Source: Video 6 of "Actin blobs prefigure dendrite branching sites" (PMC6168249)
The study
The authors film F-actin in the dendrites of class IV dendritic arborization (da) sensory neurons in living Drosophila larvae, and test how actin regulators affect F-actin and dendrite shape.

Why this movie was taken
It belongs to the part that compares F-actin behaviour with changes in dendrite shape in neurons with no mutation or knockdown. LifeAct, an F-actin marker, is expressed with ppk-GAL4 (green); ppk-CD4-tdTomato labels the dendrites of the same neurons (magenta). Larvae were early third instar (about 72 h after egg laying), mounted alive under a coverslip and imaged by confocal microscopy. Single panel: the first frame shows green only and the last shows green and magenta merged, so the sequence is probably shown once in each form (not stated). The printed clock reads 0.00 min in the first frame and 6.83 min in the last; live imaging was typically at about 20 s intervals. A red scale bar is drawn but its length is not given.

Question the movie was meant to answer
How does F-actin behave over time in the dendrite, and is there any relation between where it is and changes in dendrite shape?

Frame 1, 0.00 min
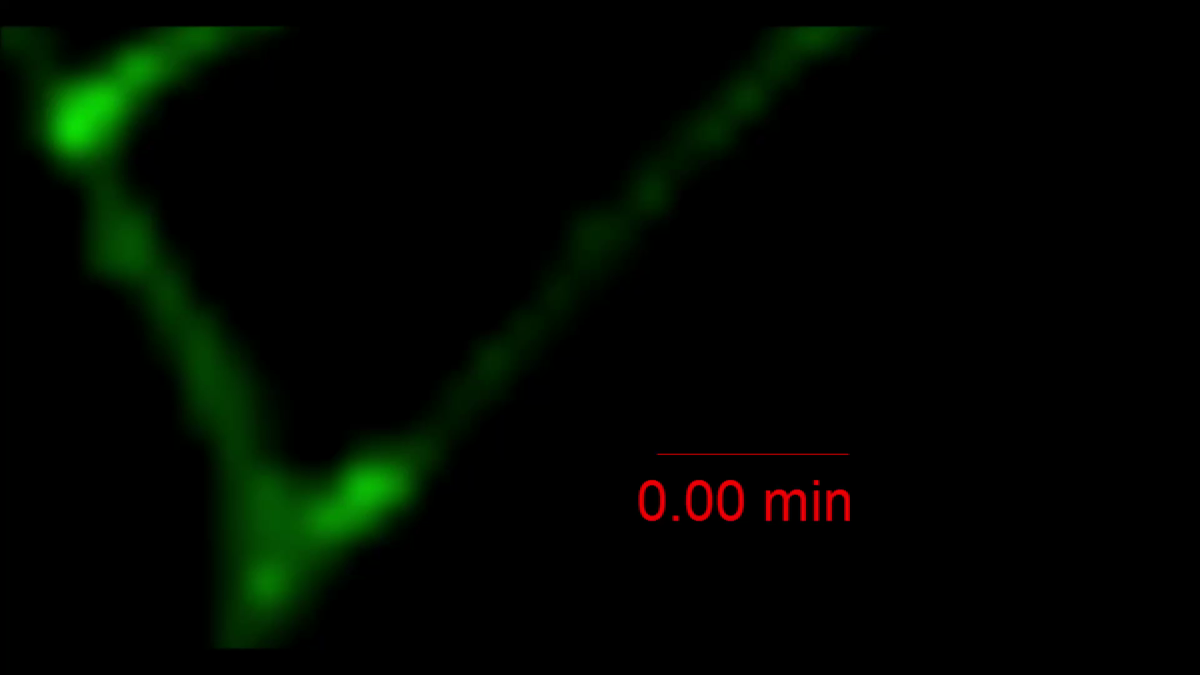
A class IV da neuron spreads a highly branched, nociceptive dendritic arbor beneath the larval epidermis, and here we are looking at a few of its branches. Microtubules support the main branches, while actin filaments, continually assembled and disassembled by nucleators, severing factors and motors, let membrane bulge, extend and retract. In other work, larval arbors are still growing at this stage, with fine branches being added and lost over minutes. LifeAct binds actin filaments reversibly, so its local brightness reports mainly where F-actin is concentrated. The experiment asks whether these concentrations move or turn over, and whether they predict where the dendrite changes shape.

At time zero F-actin is already unevenly distributed. It is dense in an elongated patch at the base of the thinner branch, just beyond the fork, with a smaller focus in the shared stem and a strong accumulation at the other branch junction. Between these sites the shafts carry weaker, slightly beaded signal, and one shaft swells modestly near the second junction. The patches could be dynamic assemblies, stable junctional actin, or partly just thicker dendrite holding more probe; without the membrane marker, a single frame cannot separate these. No new side branch is evident yet.

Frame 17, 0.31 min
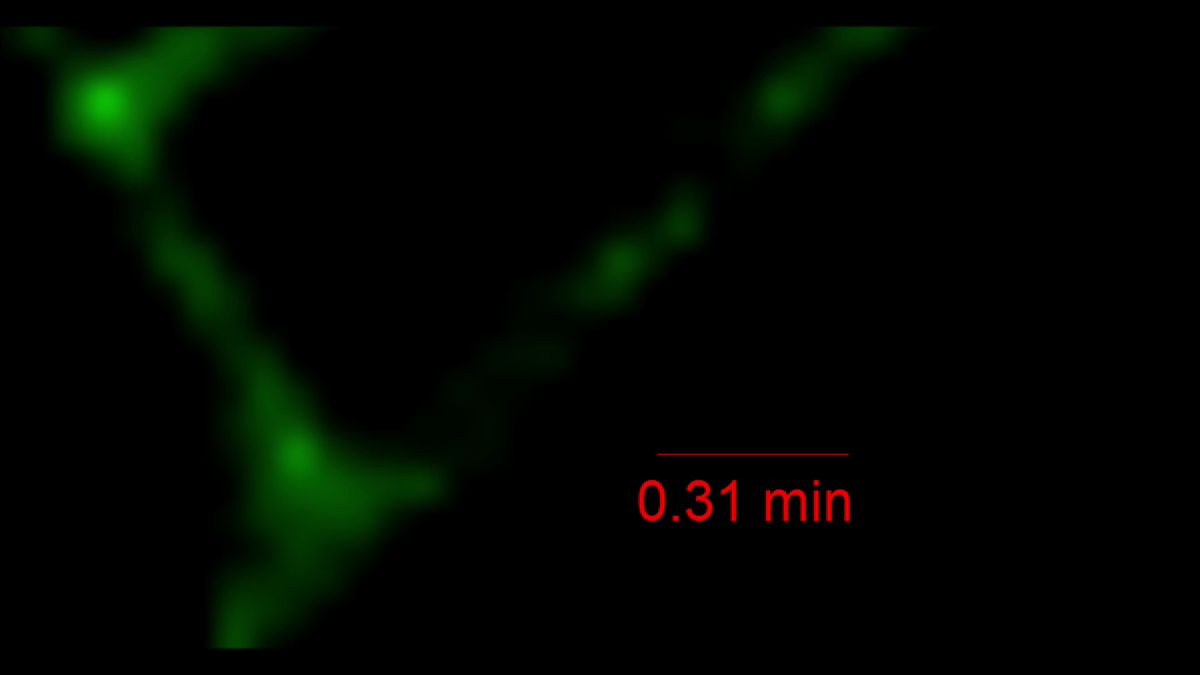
The F-actin has been redistributed within one sampling step of about 19 s, so the patch at the base of the thinner branch was probably not a fixed junctional structure. That dense patch is gone, leaving weaker, more even LifeAct signal across the fork and a small focus at the start of the neighbouring branch. Farther along the thinner branch, F-actin now stands out as separate foci beyond a nearly dark stretch. The other junction keeps its accumulation, though it is dimmer and more compact.

Filament severing and disassembly, with new assembly nearby, could act this quickly; so could transport of short filaments, but one step cannot show movement from the old patch to the new foci. The branches also shifted, unevenly, so larval movement or a focus change may account for some of the dimming and the gap. The short spur at the fork is probably the branch's remaining labelled base, and cannot be called a new protrusion without the membrane marker.

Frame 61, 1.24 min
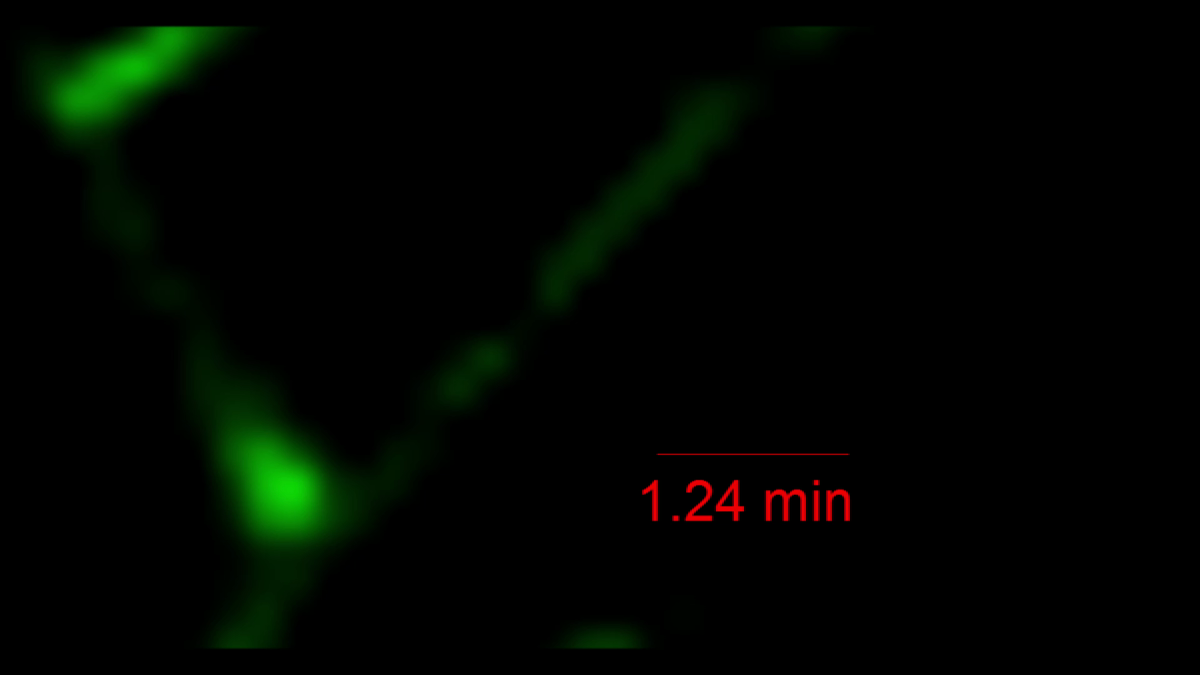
F-actin is building up inside the fork itself, over about a minute. At 0.31 min it was diffuse with one small focus; it then brightened in successive steps and condensed into the compact, dense patch now seen where the shaft leaves the junction. Local nucleation, perhaps by Arp2/3, outpacing disassembly could do this, as could gathering of existing filaments. The shaft between the two junctions lost about half or more of its LifeAct meanwhile, which fits local redistribution, though a tilt in focus could contribute.

At the other junction, F-actin first dimmed, then recovered to about its earlier strength and shifted from a round spot into an elongated patch along one branch, so an assembly can be rearranged without growing overall. The thinner branch's foci gave way to weaker, longer stretches, and faint signal now bridges its gap to the fork, suggesting a continuous dendrite poor in F-actin there.

The earlier spur did not persist, so it was no lasting protrusion. No new branch has clearly grown from the fork; whether its membrane bulged needs the CD4-tdTomato view.

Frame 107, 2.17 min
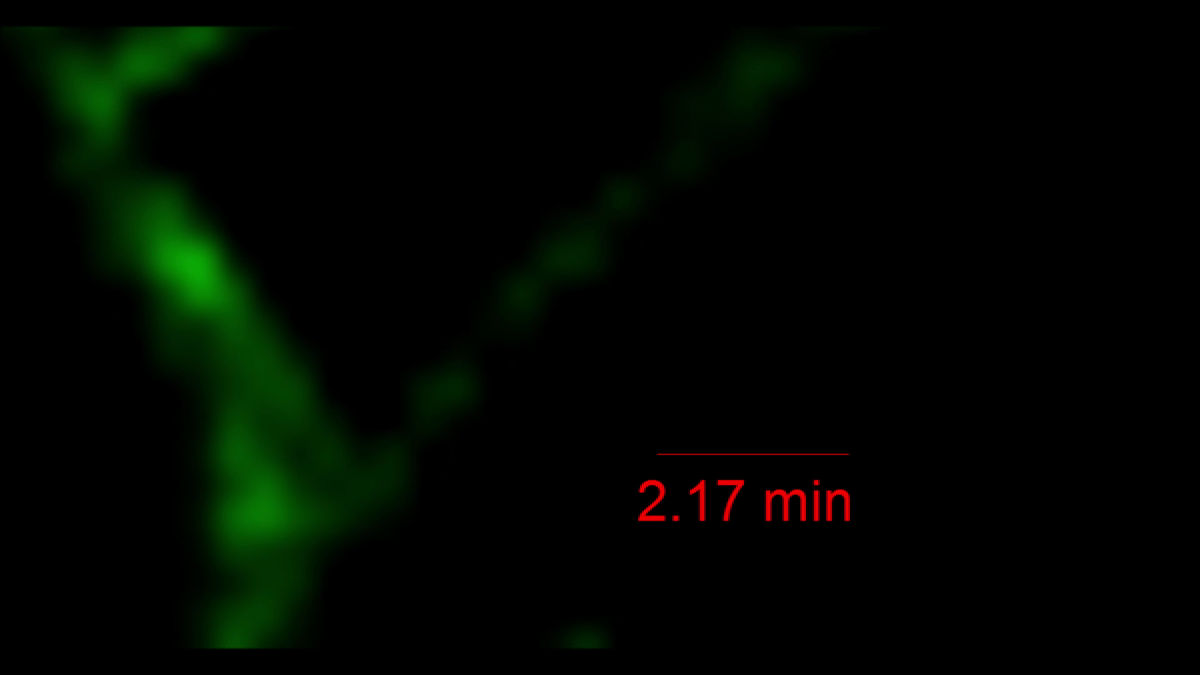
F-actin that had built up at the fork has dispersed there, and a new dense focus stands farther along the shaft toward the other junction. The dense fork patch lasted about 40 s, first extending a weaker tail up the shaft, then sitting beside a faint second swelling of signal there. Within the last 19 s step it fell to a modest focus at the fork, as a brighter one appeared near that swelling. The patch could have moved along the dendrite, since other work on these neurons sees formed F-actin puncta shift position (PMC12516318), but disassembly at the fork with new assembly on a pre-existing weak focus fits equally well.

LifeAct now outlines the lower shaft and fork twice, side by side around a dim centre. That is most simply one dendrite caught in two positions as the larva moved, not a swollen one. The neighbouring thin branch stayed dim and beaded, so the upper shaft's gain is not a uniform brightening.

At the other junction, the elongated patch faded into weaker signal along its arms, so that extension was transient too. No new branch is evident.

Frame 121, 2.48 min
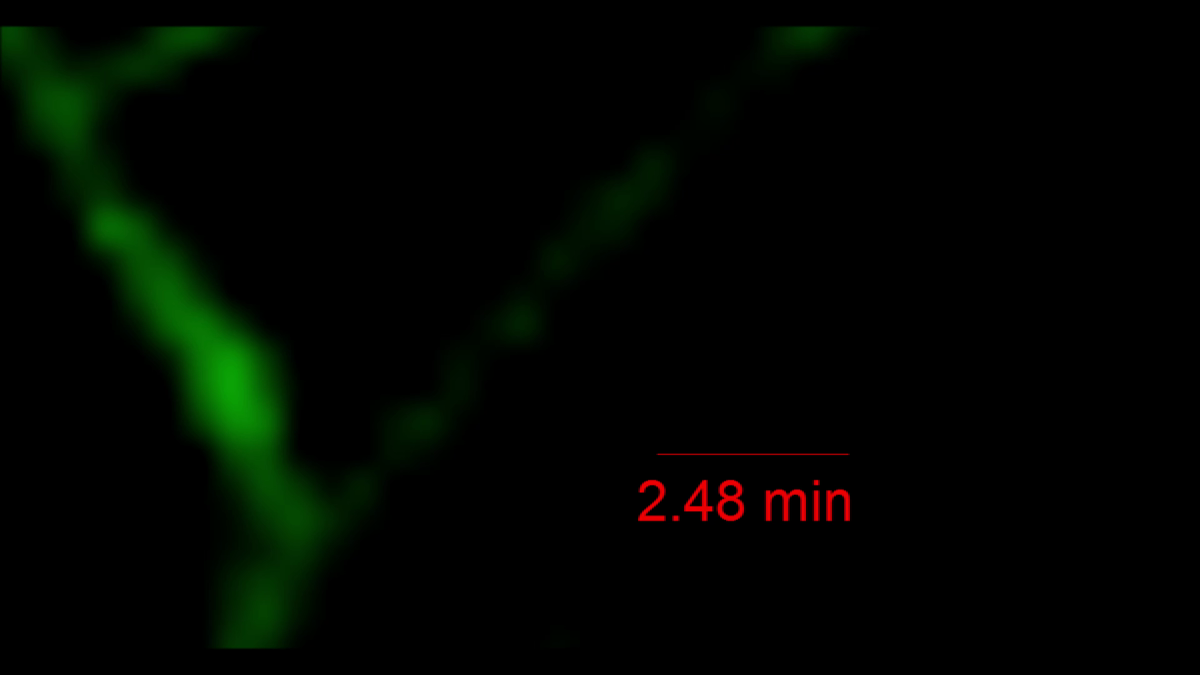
F-actin is concentrating in mid-shaft, between the two foci of 19 s ago, while the fork loses its own focus. The new patch is long and dense, and a weaker stretch runs from it to a small focus nearer the other junction. The shaft focus may have slid back toward the fork, or the two foci may have merged. Local assembly with disassembly on either side fits as well, and one step cannot separate these. The shaft now carries more LifeAct in total than at 1.87 min, before the movement, and the fork's loss is smaller than that gain, so some net assembly, or filaments arriving from elsewhere, is likely. If the patch did move, its reversal argues against steady one-way transport.

The shaft's LifeAct outline is broadest at the patch, but a bright, blurred actin spot also looks wide, so whether the membrane is pushed out cannot be judged from this marker. Beside the fork, the doubled outline has resolved into a single process, and the branches shifted again, as expected if the larva moved. The thin branch remains poor in F-actin, and no new branch is evident.

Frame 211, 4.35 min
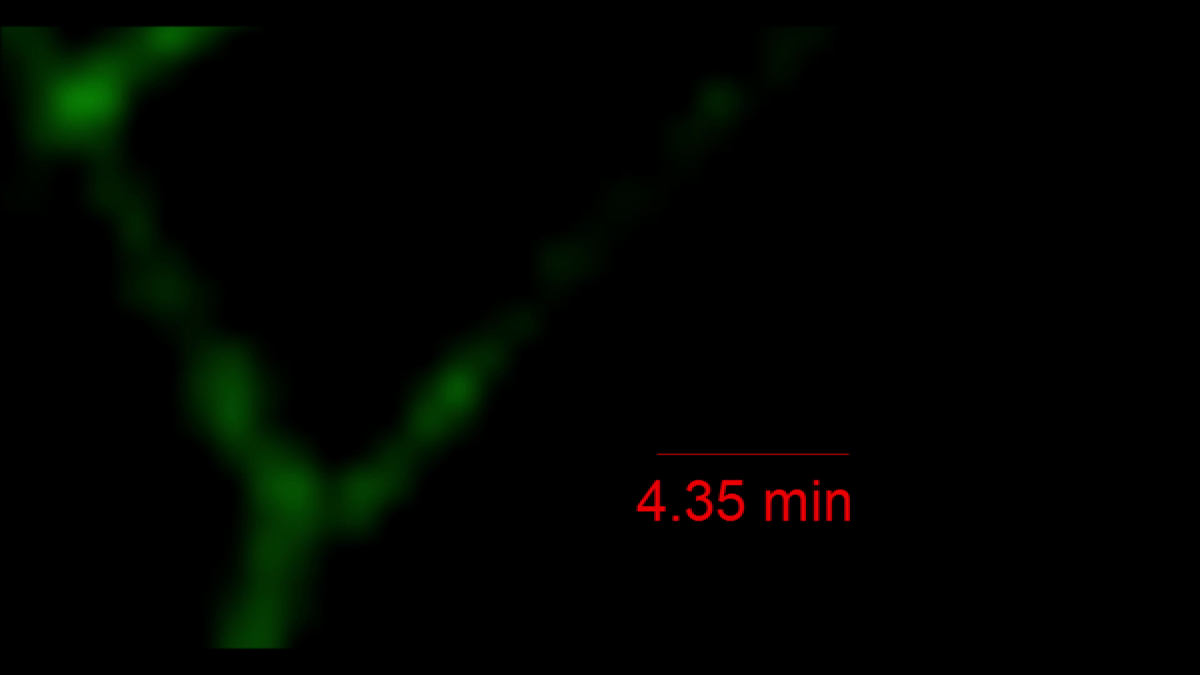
F-actin is leaving the shaft, while the other junction and the thinner branch have gained some. The mid-shaft assembly first condensed into a compact, very bright focus as another formed in the stem below the fork. It then spread toward the fork and faded, but a remnant stayed at roughly the same place for almost two minutes. It had therefore stalled there, held as a stationary assembly or renewed by filament turnover, rather than sliding steadily along the shaft.

The other junction had brightened by 3.41 min and held a dense focus by 4.04 min, which is still present but weaker now. The previously actin-poor thin branch gained an elongated patch by 3.72 min, later found nearer the fork. Opposite changes in neighbouring segments argue against uniform bleaching or defocus. Actin could be redistributed, or each site could be assembling and disassembling independently.

The shaft near the other junction has a thin, weak LifeAct outline, but loss of filaments alone would give that, so it does not show that the dendrite narrowed. The thinner branch's base is richer in F-actin, but no new branch is evident.

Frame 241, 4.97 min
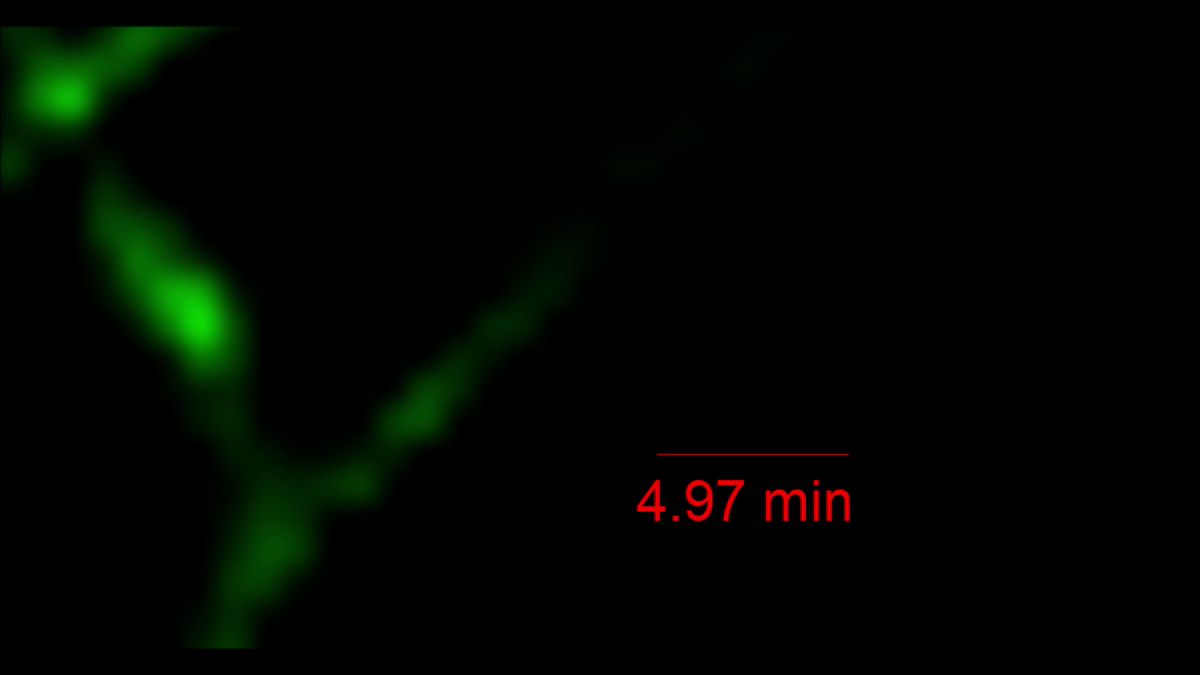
F-actin is reassembling in the shaft it had largely left. At 4.66 min LifeAct there was weak and spread out. Within the next 19 s step it rose about fivefold into the strongest patch of this interval, densest toward the fork and tapering toward the other junction. The patch formed over a weak thickening already present in the shaft, nearer the other junction than the earlier remnant. LifeAct along the whole shaft more than doubled, so sliding of the remnant could supply only part of it; local nucleation, or filaments arriving from out of view, must supply the rest.

The other junction's focus dispersed and then re-formed over the same two steps, so these assemblies can be rebuilt where they were. The fork and the inner part of the thinner branch changed little while the shaft brightened, and the outer thin branch dimmed, so a global intensity change cannot explain the pattern, though uneven focus could contribute.

The shaft looks distinctly wider along the patch and narrow on either side. Actin-associated swelling is possible, but blur from a bright source also widens the LifeAct outline. No new branch is evident.

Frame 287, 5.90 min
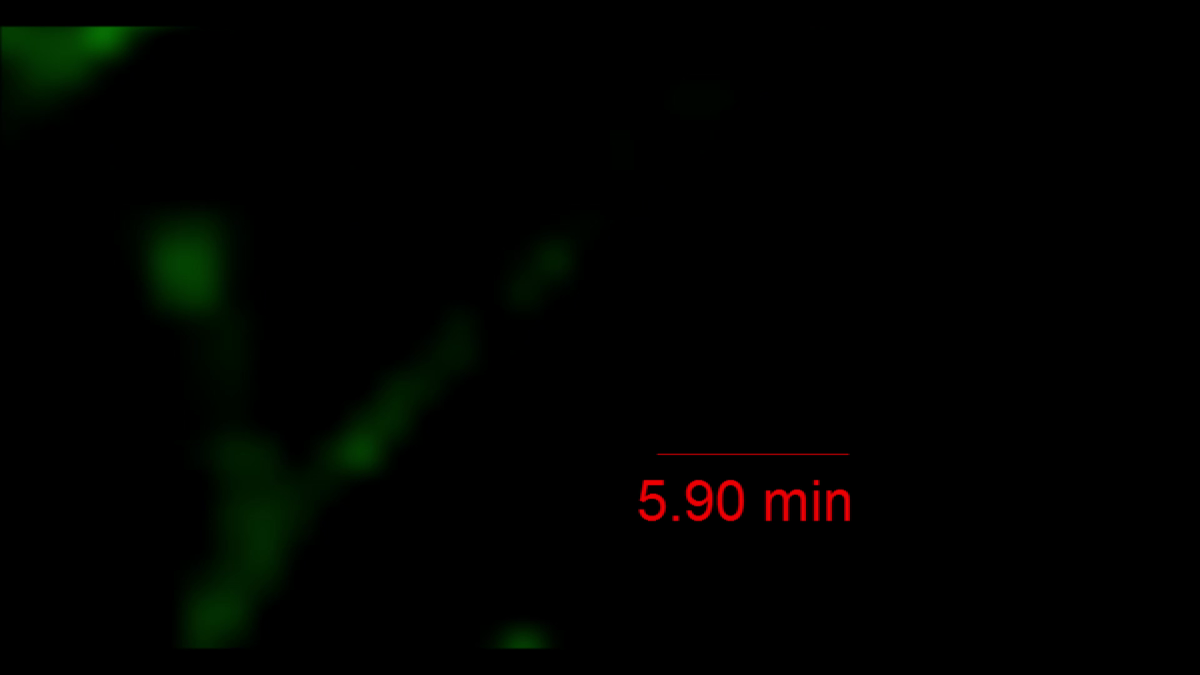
The shaft has sent out an F-actin-rich side process from the patch that re-formed at 4.97 min, the first candidate new branch here. By 5.28 min the patch was brightest and had become triangular, with a short arm pointing toward the thin branch. By 5.59 min the arm was longer and thinner, with a separate focus beyond its end, while dense F-actin remained at its base. Actin therefore gathered at this site before the arm appeared; branched nucleation, perhaps by Arp2/3, could push membrane outward there. Alternatively, actin could have filled an existing twig, or better focus revealed one, since the outer thin branch also became clearer; the CD4-tdTomato view must decide.

At 5.90 min only a dim, rounded focus remains at the base. Disassembly and retraction are possible, but LifeAct dimmed nearly everywhere and even the established shaft toward the other junction disappeared, so defocus probably contributes and retraction is not established.

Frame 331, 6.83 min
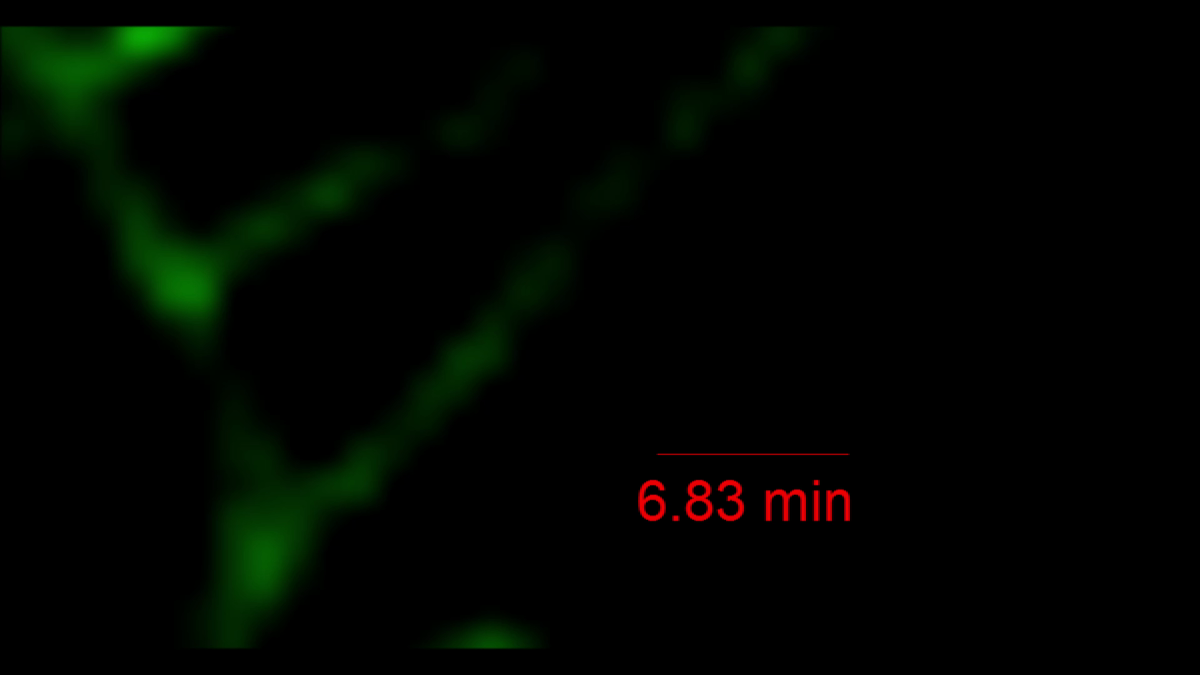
The side process is now a sustained, lengthening branch, and F-actin still marks its base, at about half the brightness it had when the arm first appeared. By 6.21 min the patch, the process and the shaft toward the other junction had all returned together, so the fading at 5.90 min was mostly an imaging loss from movement or defocus rather than retraction. F-actin then reached farther outward at each step, swelling at 6.53 min into a focus partway along the process with faint signal beyond. By 6.83 min that focus has spread into a longer stretch, followed by weak, separate segments.

Assembly within the process could be driving membrane outward while the basal patch supplies or anchors filaments. In other work on class IV neurons, tagged Arp3 gathers at a site about a minute before branching and then declines at the new branch's base (PMC8534399), which would fit a weaker basal patch here, though nothing in this movie reports Arp2/3. LifeAct filling or refocusing of an existing twig remains possible until CD4-tdTomato shows the membrane.

The basal patch became triangular, then stretched along the shaft away from the fork. The shaft between patch and fork dimmed and looks thinner as the stem at the fork brightened, so actin is still being redistributed.

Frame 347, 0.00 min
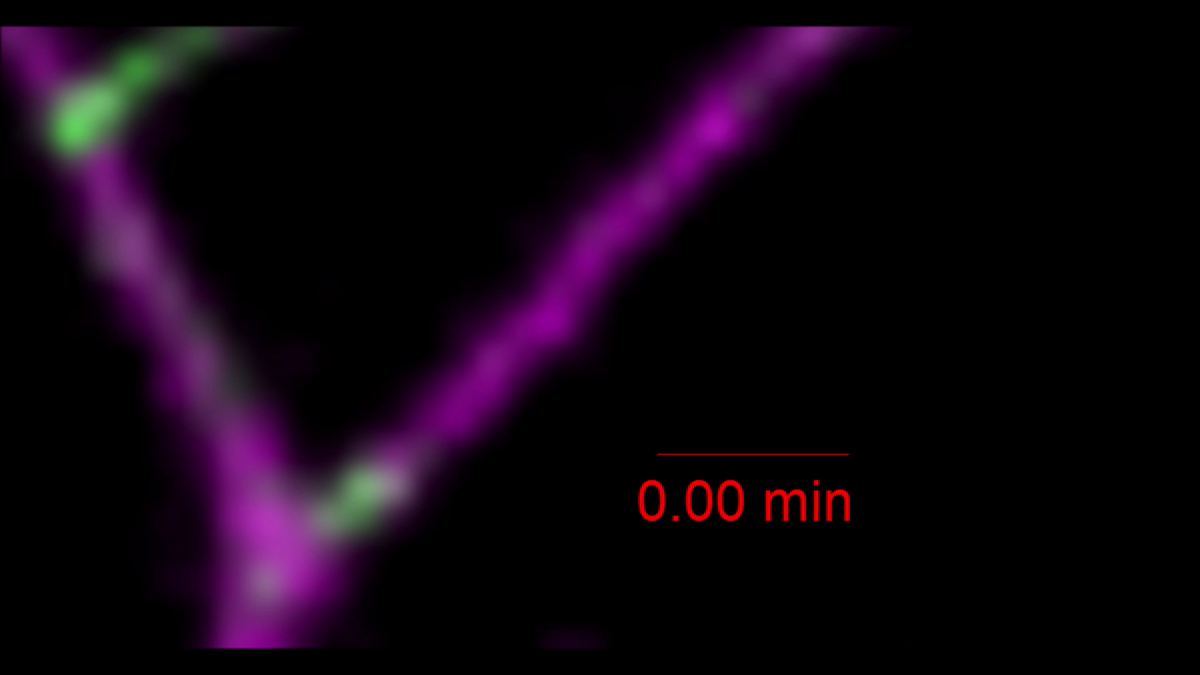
The clock has returned to 0.00 min, so this is the same neuron at the start again, before the side process, now with its membrane visible. CD4-tdTomato shows an almost continuous dendrite through the stem, fork, shaft and thinner branch, so F-actin really is concentrated in short stretches of it. Membrane signal is strongest in the fork, where LifeAct is modest. At the thinner branch's base it is about as strong as farther out along that branch, although LifeAct there is several times stronger. That patch is therefore not simply thicker dendrite holding more probe. At the other junction dense F-actin lies on ordinary membrane, whereas the side branch leaving it is F-actin-rich but membrane-poor.

The outer thinner branch is nearly as wide as the shaft yet poor in F-actin, so it is not as thin a dendrite as LifeAct alone suggested.

No membrane-labelled twig is evident along the shaft where the later process arose. This weakens the existing-twig explanation, though a very fine or out-of-focus twig could be missed. The replay must show whether membrane extends after F-actin gathers.

